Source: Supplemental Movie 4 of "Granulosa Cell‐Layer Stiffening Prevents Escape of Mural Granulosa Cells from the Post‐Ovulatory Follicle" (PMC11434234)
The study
The authors culture mouse ovarian follicles that can ovulate in a dish, and study the mural granulosa cells (mGCs, the cells that stay in the follicle after ovulation and form the corpus luteum). They test how the ovulatory hormone signal (hCG) and focal adhesion proteins affect the mGC layer.

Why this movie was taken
It is part of the knockdown experiments. Follicles received lentivirus carrying an interfering RNA against vinculin (VCL), a structural protein of focal adhesions, or a scrambled control, for 48 h, and were then moved to ovulation-inducing medium with hCG. According to the text they were punctured 6 h later: the wall is pierced once with a microneedle tip, then the surface is pressed with the non-needle tip by an operator blinded to group. Left panel: si-Control; right panel: si-VCL. No fluorescent marker is described for this movie. Dashed yellow outlines and text are added by the authors. Scale bars 200 µm; frame interval and playback speed are not stated.

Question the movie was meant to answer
Does lowering vinculin change how the mGCs behave when the follicle is punctured and pressed?

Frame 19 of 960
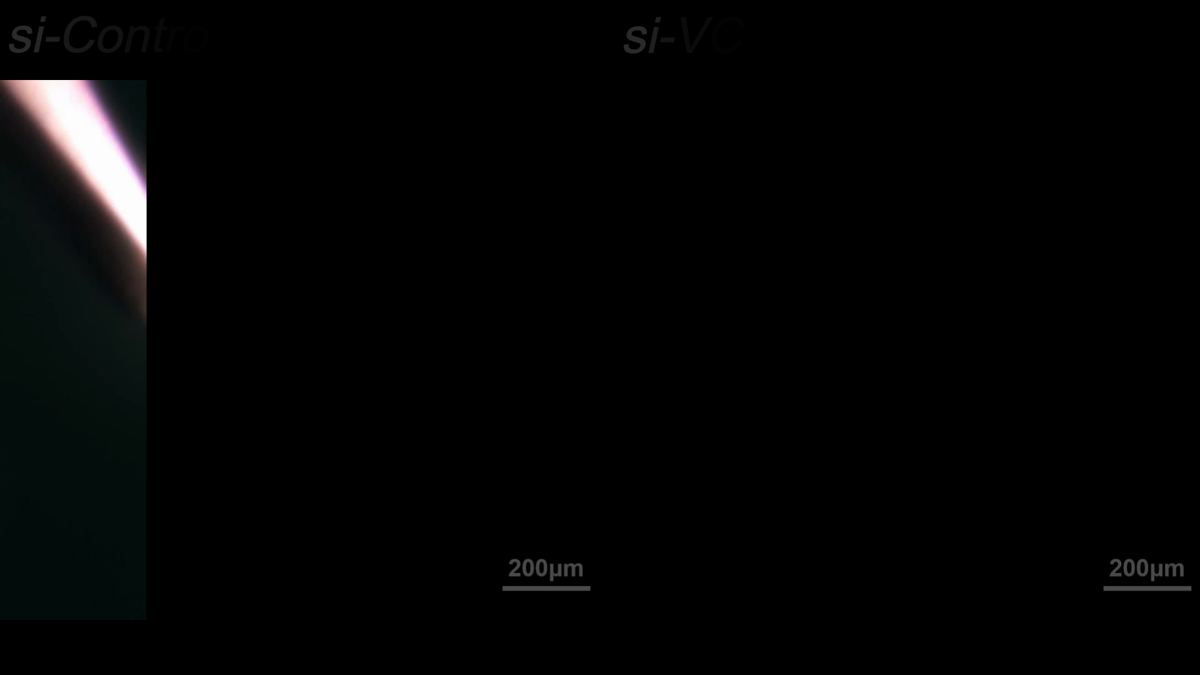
The system is an ovulatory mouse follicle: an oocyte wrapped in cumulus cells, a fluid-filled antrum, and layers of mural granulosa cells (mGCs) lining a basement membrane, with theca outside. Normally, the LH surge, mimicked here by hCG, acts on LH receptors carried mainly by mGCs and theca. The mGCs relay the signal through EGF-like factors, so the oocyte resumes meiosis and the cumulus expands and loosens. At rupture the cumulus-oocyte complex leaves, while the mGCs must stay behind to build the corpus luteum.

That retention probably depends on adhesion. In other cells, integrins grip matrix and talin links them to actin; vinculin binds stretched talin and strengthens the link under load. Piercing the wall opens an artificial exit, and pressing drives the contents toward it, testing whether mGCs hold after 6 h of hCG. If vinculin matters, depleted mGCs should escape more readily than controls. The movie cannot itself show how far vinculin was lowered.

For now, no follicle, cell or release is visible. The control view is only partly revealed, showing a bright, out-of-focus shaft, probably the microneedle, and the si-VCL view is still blank. The starting condition of either mGC layer therefore cannot yet be judged.

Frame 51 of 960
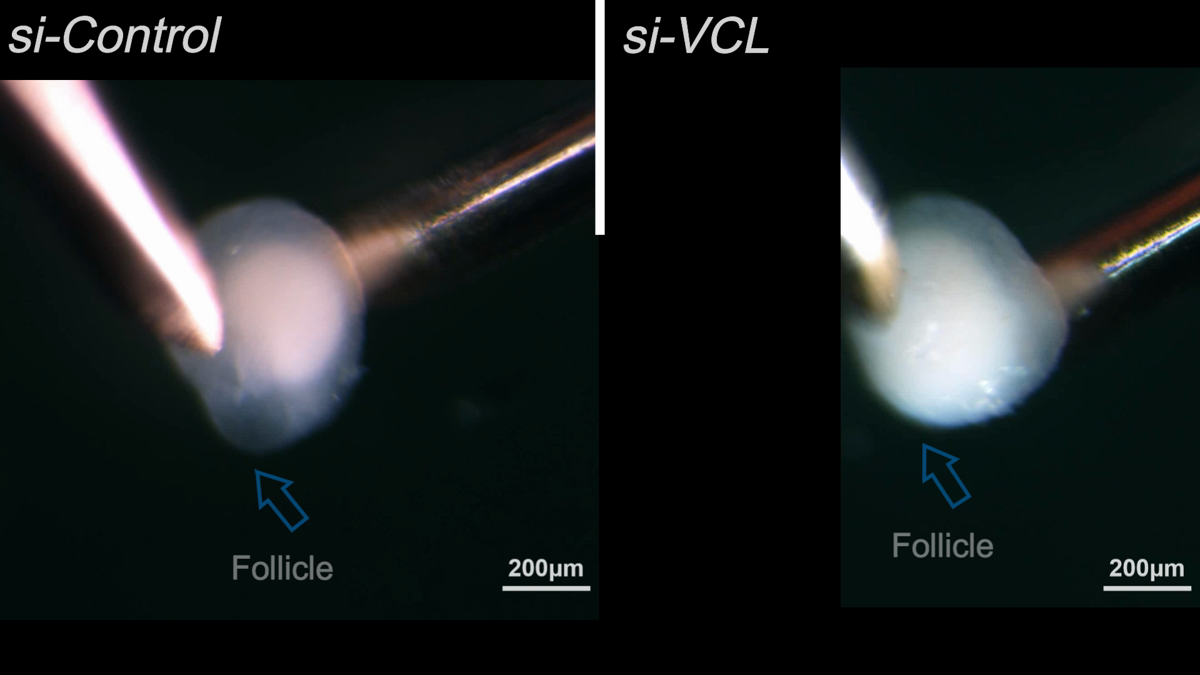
Both follicles are now visible and still look like closed, pressurised tissue: neither shows cells or a cumulus-oocyte complex outside its wall. The tissue itself has not moved; the views were only uncovered. Each follicle is roughly 0.5 mm across, a size compatible with a large antral follicle, and sits between two tools, so the bright shaft noted earlier is one of a pair and its role is not yet clear.

Without a label, contrast comes from light scattering. In the control, a clearer outer zone surrounds a dense interior, probably packed granulosa cells, perhaps with the cumulus-oocyte complex, seen through thinner or more fluid-rich tissue. The si-VCL follicle looks more uniformly opaque, but orientation, focus and lighting differ, so this cannot be credited to vinculin loss. Its intact, rounded outline suggests that knockdown has not grossly collapsed the follicle. Whether mGC anchorage is weaker should show only under load, once the wall is open.

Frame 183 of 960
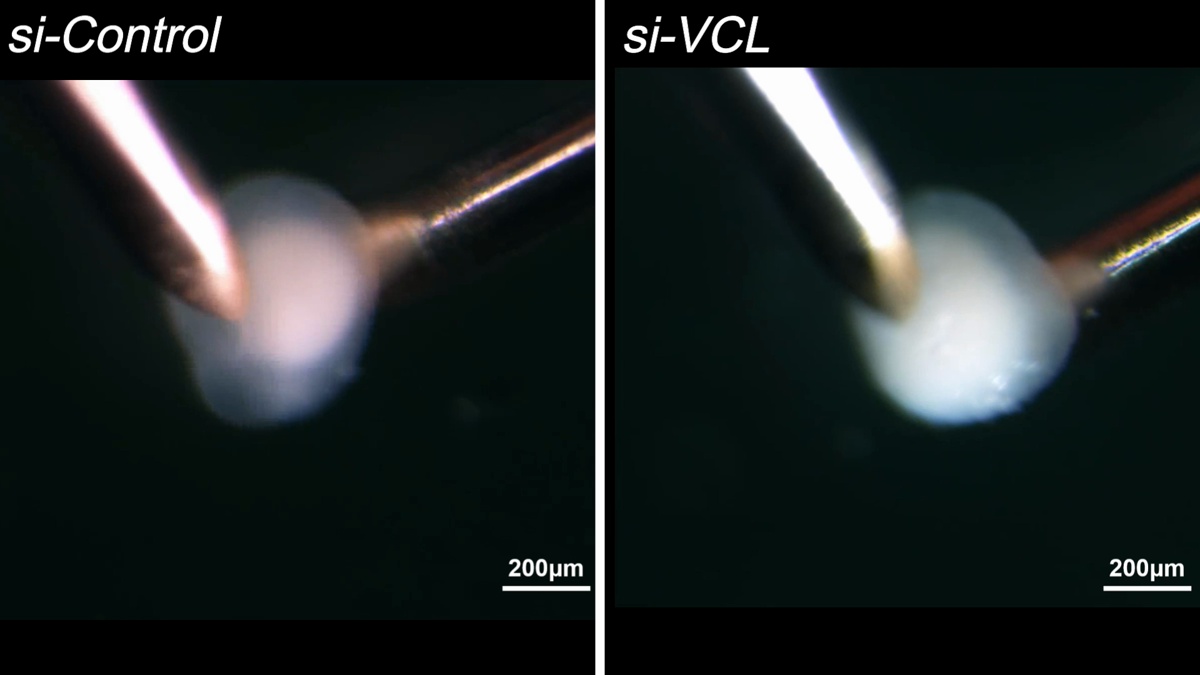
Both follicles are now being handled, and each responds as one cohesive body, with wall and contents moving together. For most of the interval the tissue was identical from frame to frame, probably a held picture for the labels, so that stillness says nothing about mGC stability. Only at the end do the tools move. The control follicle shifts by roughly 50 µm and its dense interior travels with the clearer outer zone; the si-VCL follicle moves less and keeps its rounded outline.

Neither follicle releases visible cells or a cumulus-oocyte complex. Probably the force so far only displaces the follicle, with basement membrane and theca still containing the granulosa cells. The slight change in the control's outline could be mild compression, but rotation or defocus would look similar. No puncture can be identified, so mGC anchorage is not yet tested and the groups cannot be compared. My earlier word "pressurised" went too far: a rounded outline does not measure antral pressure.

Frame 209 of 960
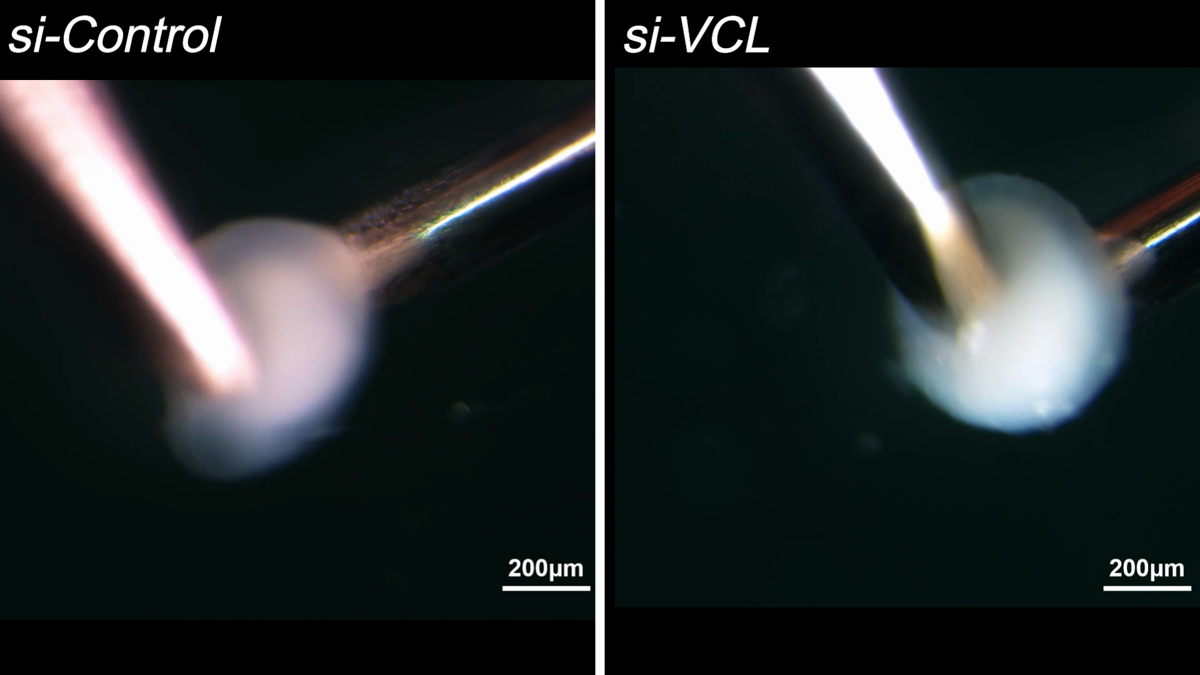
Both follicles now take more local load, and their granulosa cells still hold together as one mass: no stream of cells and no cumulus-oocyte complex can be seen outside either wall. In the control, the tool sinks against the follicle and lies over it through most of the interval, while the dense interior stays compact beside the tip. The clearer, rounded lobe next to it was already there when the follicle first came into view, so it is probably a standing feature of thin wall or antrum and not tissue yielding to this load. Near the end the whole follicle shifts and looks more elongated, which compression, rotation or refocusing could each produce.

The si-VCL follicle also moves with its tool and remains rounded. Its margin looks slightly uneven near the tip at the end, yet this is too small to call mGC escape. In both follicles the tip is seen as if through tissue, so the wall at least dents around it; the tips may have entered or may only overlap in this view, so puncture is unproven. So far, vinculin-depleted tissue shows no obvious loss of cohesion, but mGC retention at an open exit remains untested.

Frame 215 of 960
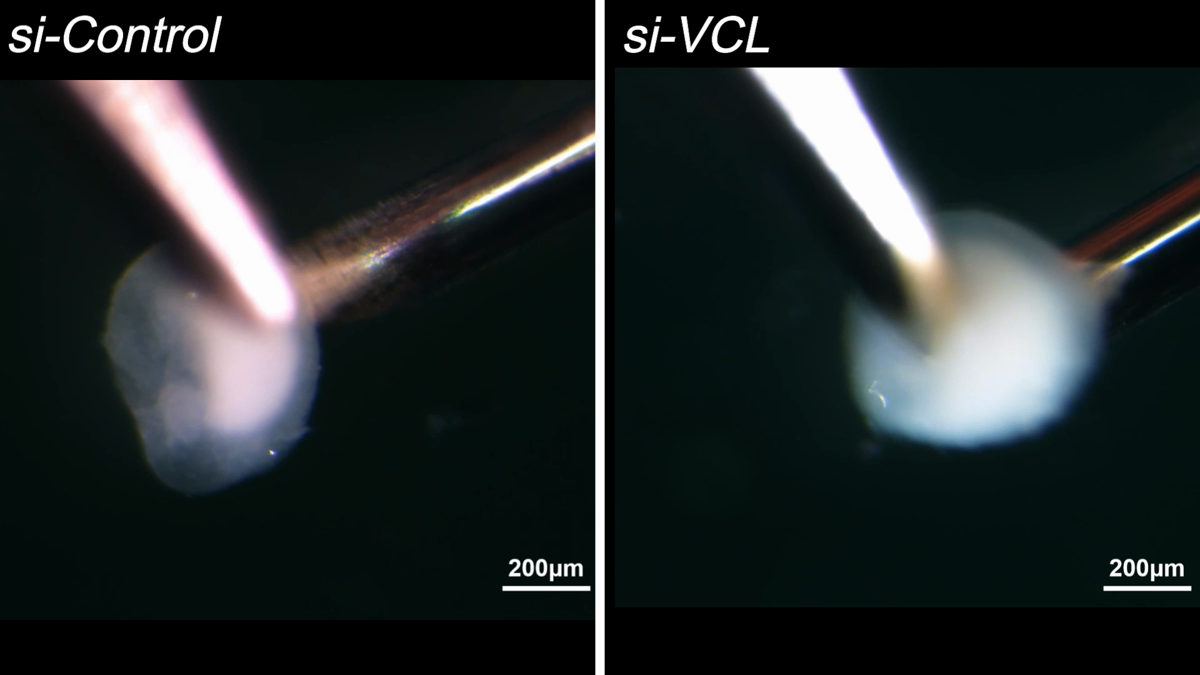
The granulosa cells in both follicles still hold together under the tools, with no stream of cells or cumulus-oocyte complex outside either wall. Both views jump at the same moment, probably an edit or skipped time, so this is a before-and-after comparison and says nothing about how fast the tissue deforms.

The control follicle now shows a broad, mottled translucent region beside a compact opaque mass, within a continuous but indented margin. My earlier picture of a clear zone surrounding a dense core was too symmetrical: the dense tissue sits off-centre. The clear side is probably antrum or thinly layered wall, and the opaque side packed granulosa cells. A pale, rounded body of about 100 µm at their border could be the oocyte with some cumulus, or just a tissue fold.

The si-VCL follicle looks wider and flatter, with a clearer corner, compatible with compression or rotation. Its dense mass stays whole. Puncture remains unproven, so mGC retention is still untested.

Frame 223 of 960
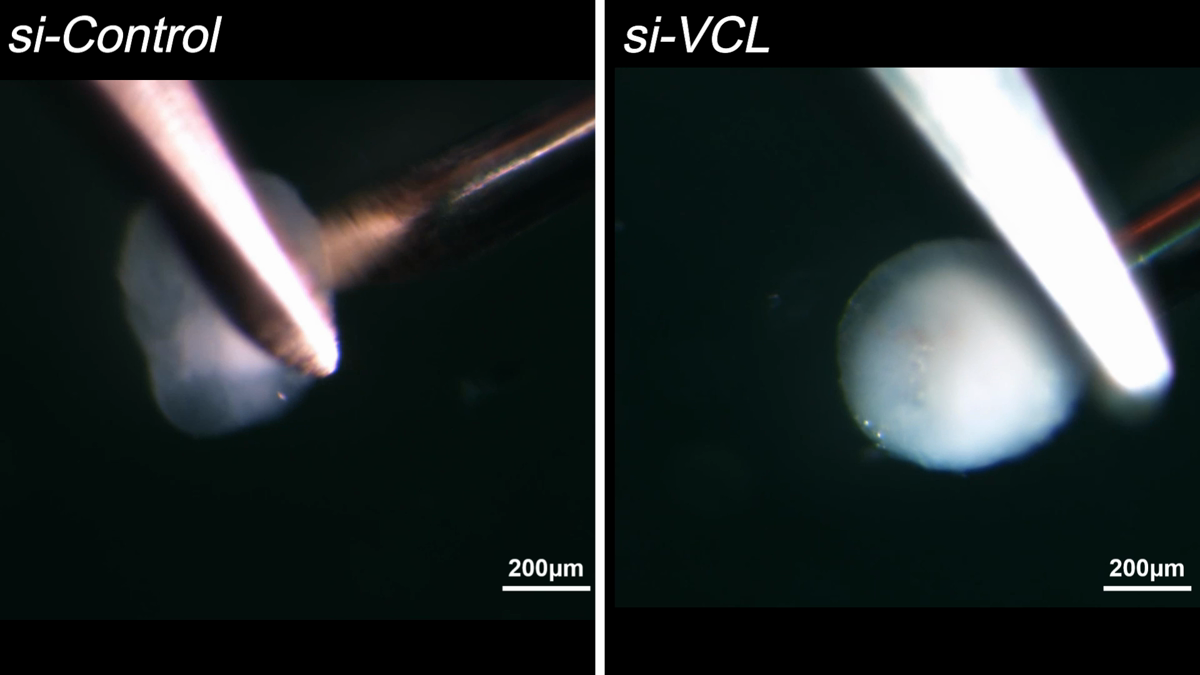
The si-VCL follicle springs back once the needle lifts away: the flattened outline rounds up again, so the earlier widening was mostly reversible compression. Elastic recoil of the wall, basement membrane and packed granulosa cells probably restores the shape. Where the tip had pressed, a short row of bright specks now marks the surface. This is the best candidate so far for a puncture, although a surface scuff could look the same. A pale cone of tissue is drawn toward the second tool, suggesting that the outer wall sticks to it.

A broader, blunt-looking tool then appears and comes to lie along the follicle's flank, perhaps the start of pressing. No cells leave the marked site, so if the wall is open, a hole alone does not empty the vinculin-depleted follicle.

The control lies under its tool, its margin indented but continuous, with no visible release. The two follicles may be at different steps, so mGC retention cannot yet be compared.

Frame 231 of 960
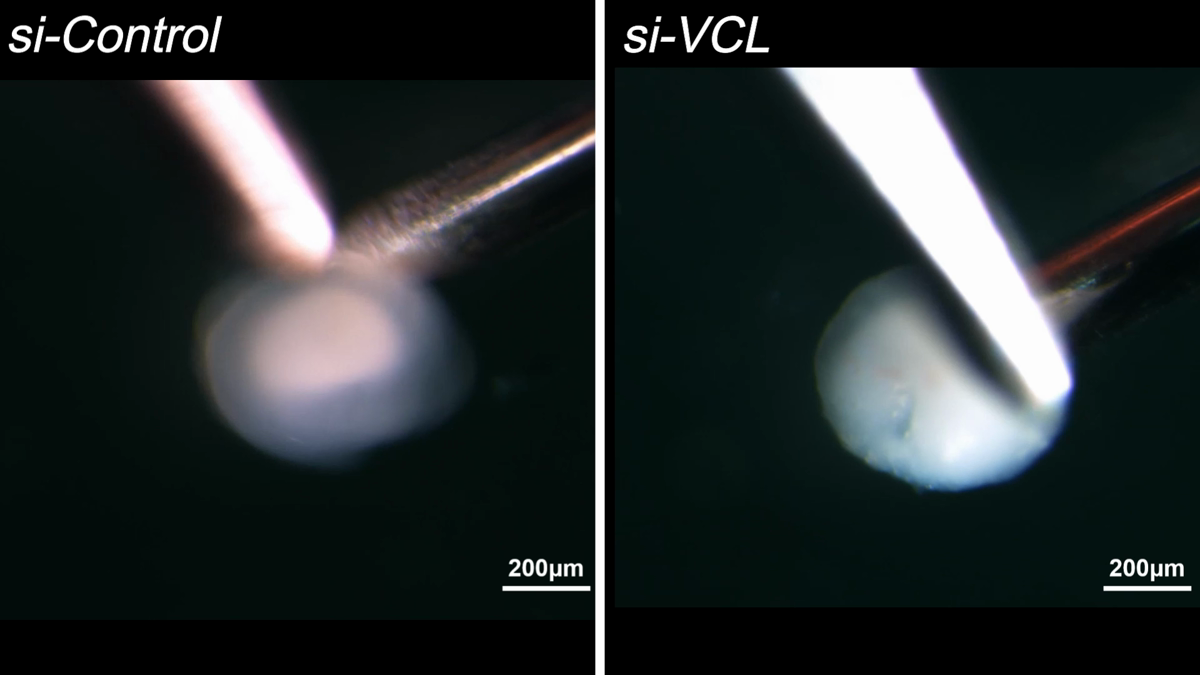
The si-VCL follicle now appears to come under the pressing load, and its marked surface site shows a short, dark-edged cleft. The blunt tool stays beside the flank for most of the interval and lies over the tissue only in the last step. The row of specks is replaced by the cleft in that same step. This strengthens the case for a puncture, with compression probably stretching the wall and parting its edges. However, both views jump together there, probably an edit or skipped time, and this surface also comes into sharper focus, so the opening itself was not followed and a fold could look similar. No cells emerge, so the vinculin-depleted granulosa cells still hold at this early, probably light load. The outer tissue remains tethered to the second tool.

The control follicle shifts under its tool and, after the same jump, is seen as a smooth, defocused oval with the tip at its edge. This single view could mean elastic recoil, but a different angle or focus would do as well and could hide small dents or a wound. Its opaque mass now appears surrounded by clearer tissue, so the off-centre position I described earlier probably depends on viewing angle. It shows no release either, and retention under matched pressing cannot yet be compared.

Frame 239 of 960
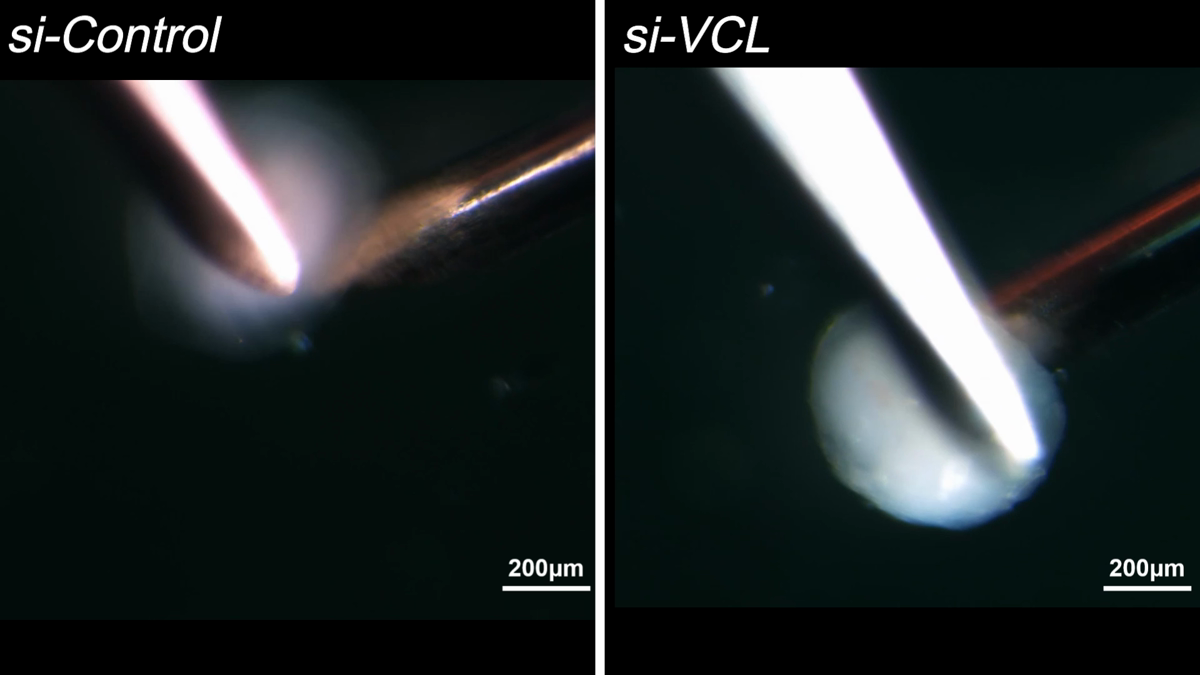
Both follicles are pressed more deeply, and their granulosa cells still stay together, with no stream of cells or cumulus-oocyte complex outside either wall. In the si-VCL follicle the tool now lies across the tissue, which bulges on both sides of it, as a soft, cohesive body would. The cleft I favoured as a puncture persists at first and is then gone, and smoother surface faces us. The follicle probably rolled, taking the mark out of view, but a shallow fold that flattened out would look the same, so the evidence for an open wall is weaker.

The isolated speck beside the vinculin-depleted follicle was already there when the needle lifted away, so this pressing did not shed it; it could be a few surface cells or debris and says nothing about mGC anchorage.

The control is drawn up between its tools and briefly shows a scalloped but continuous margin around its dense interior, before it bends under the tip and defocuses. A single speck at its edge is equally ambiguous. Retention still cannot be compared.

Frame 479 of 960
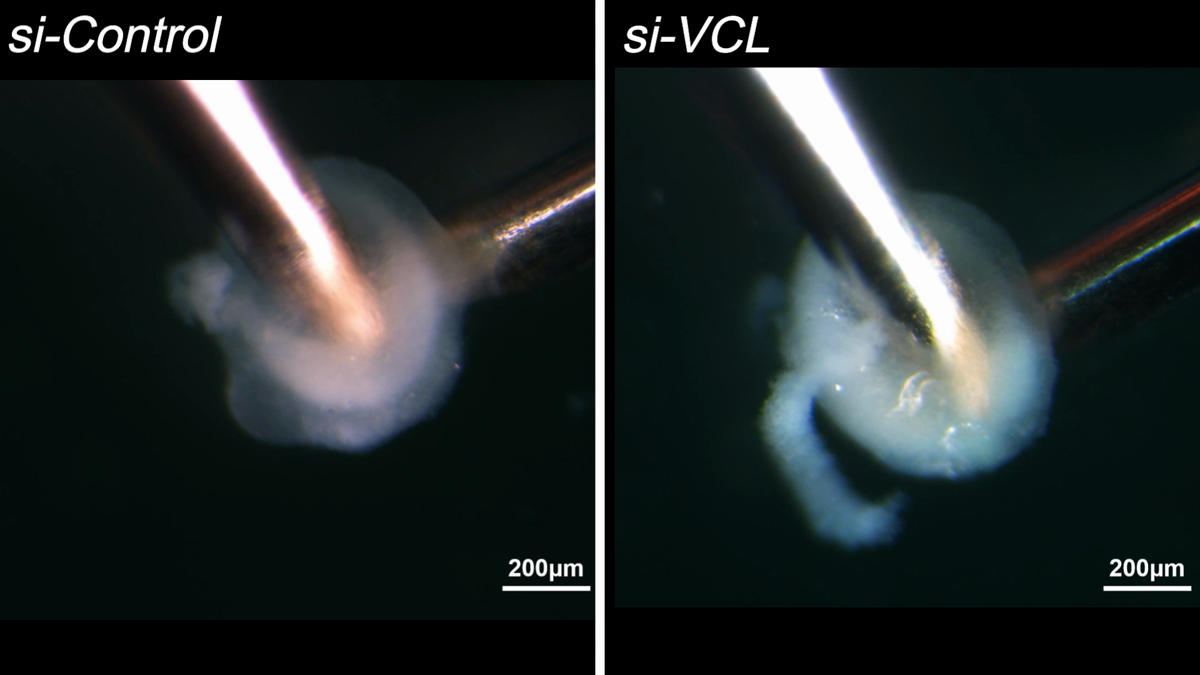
The granulosa cells have now left both follicles under pressing, and far more have left the vinculin-depleted one. Its mGCs burst out abruptly as the tool sinks in: a thick tongue appears from one sampled view to the next and reaches most of its length within a few more, then mainly uncurls. As the authors outline them, they form a curved strand roughly 0.1 mm thick and over 0.5 mm long. The control yields more gradually, pushing out a clump about 0.15 mm across and keeping a dense crescent of tissue inside. The authors' outlines differ about fivefold in area. Both walls must therefore be open, though whether the needle made the holes or the pressing tore them is not seen.

The strand holds together as it emerges, so cell-cell contacts or shared matrix probably still bind these mGCs while their grip on the basement membrane yields. Weaker talin-actin coupling at focal adhesions would explain this, although vinculin also supports cadherin junctions (PMC5501900). A larger hole or harder press could do the same; neither is measured, and this is one follicle per group.

Release appears early in the interval; afterwards both follicles are unchanged, probably a held picture for the labels, so it does not show that release has stopped.

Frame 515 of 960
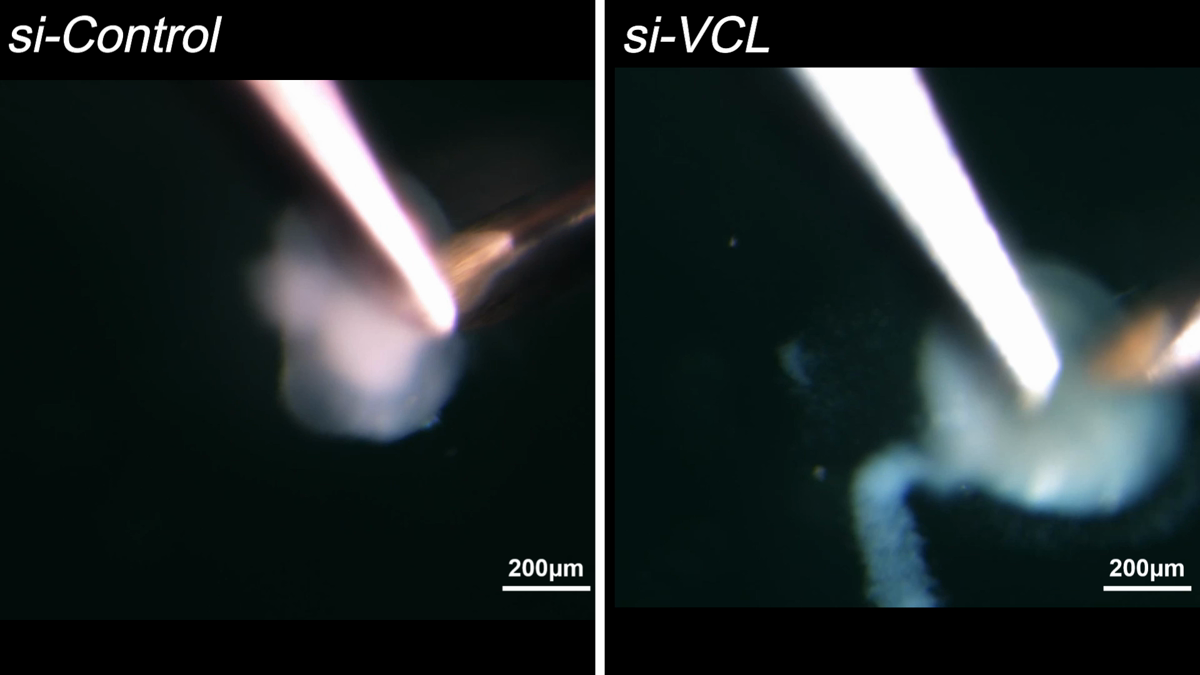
The released mGCs of the vinculin-depleted follicle stay joined to one another and to the follicle as pressing resumes. The strand swings with the follicle as it is pushed about, and finally trails out of view with a granular, cell-like edge. Cell-cell contacts or sticky matrix therefore probably still carry load, which fits loss of anchorage to the wall better than general loss of cohesion. Whether more mGCs have come out is unclear, because the strand's far end is hidden and its apparent width varies with focus. Much opaque tissue also remains inside, so release is partial.

Fine specks and a small separate clump now lie beside this follicle, probably a few granulosa cells shearing off, though debris is possible.

The control also moves and is squeezed or turned into a narrower shape, yet releases no strand. Its protruding clump looks broader at the end, but defocus prevents calling this further escape. The contrast in mGC retention persists, with the applied forces still unmeasured.

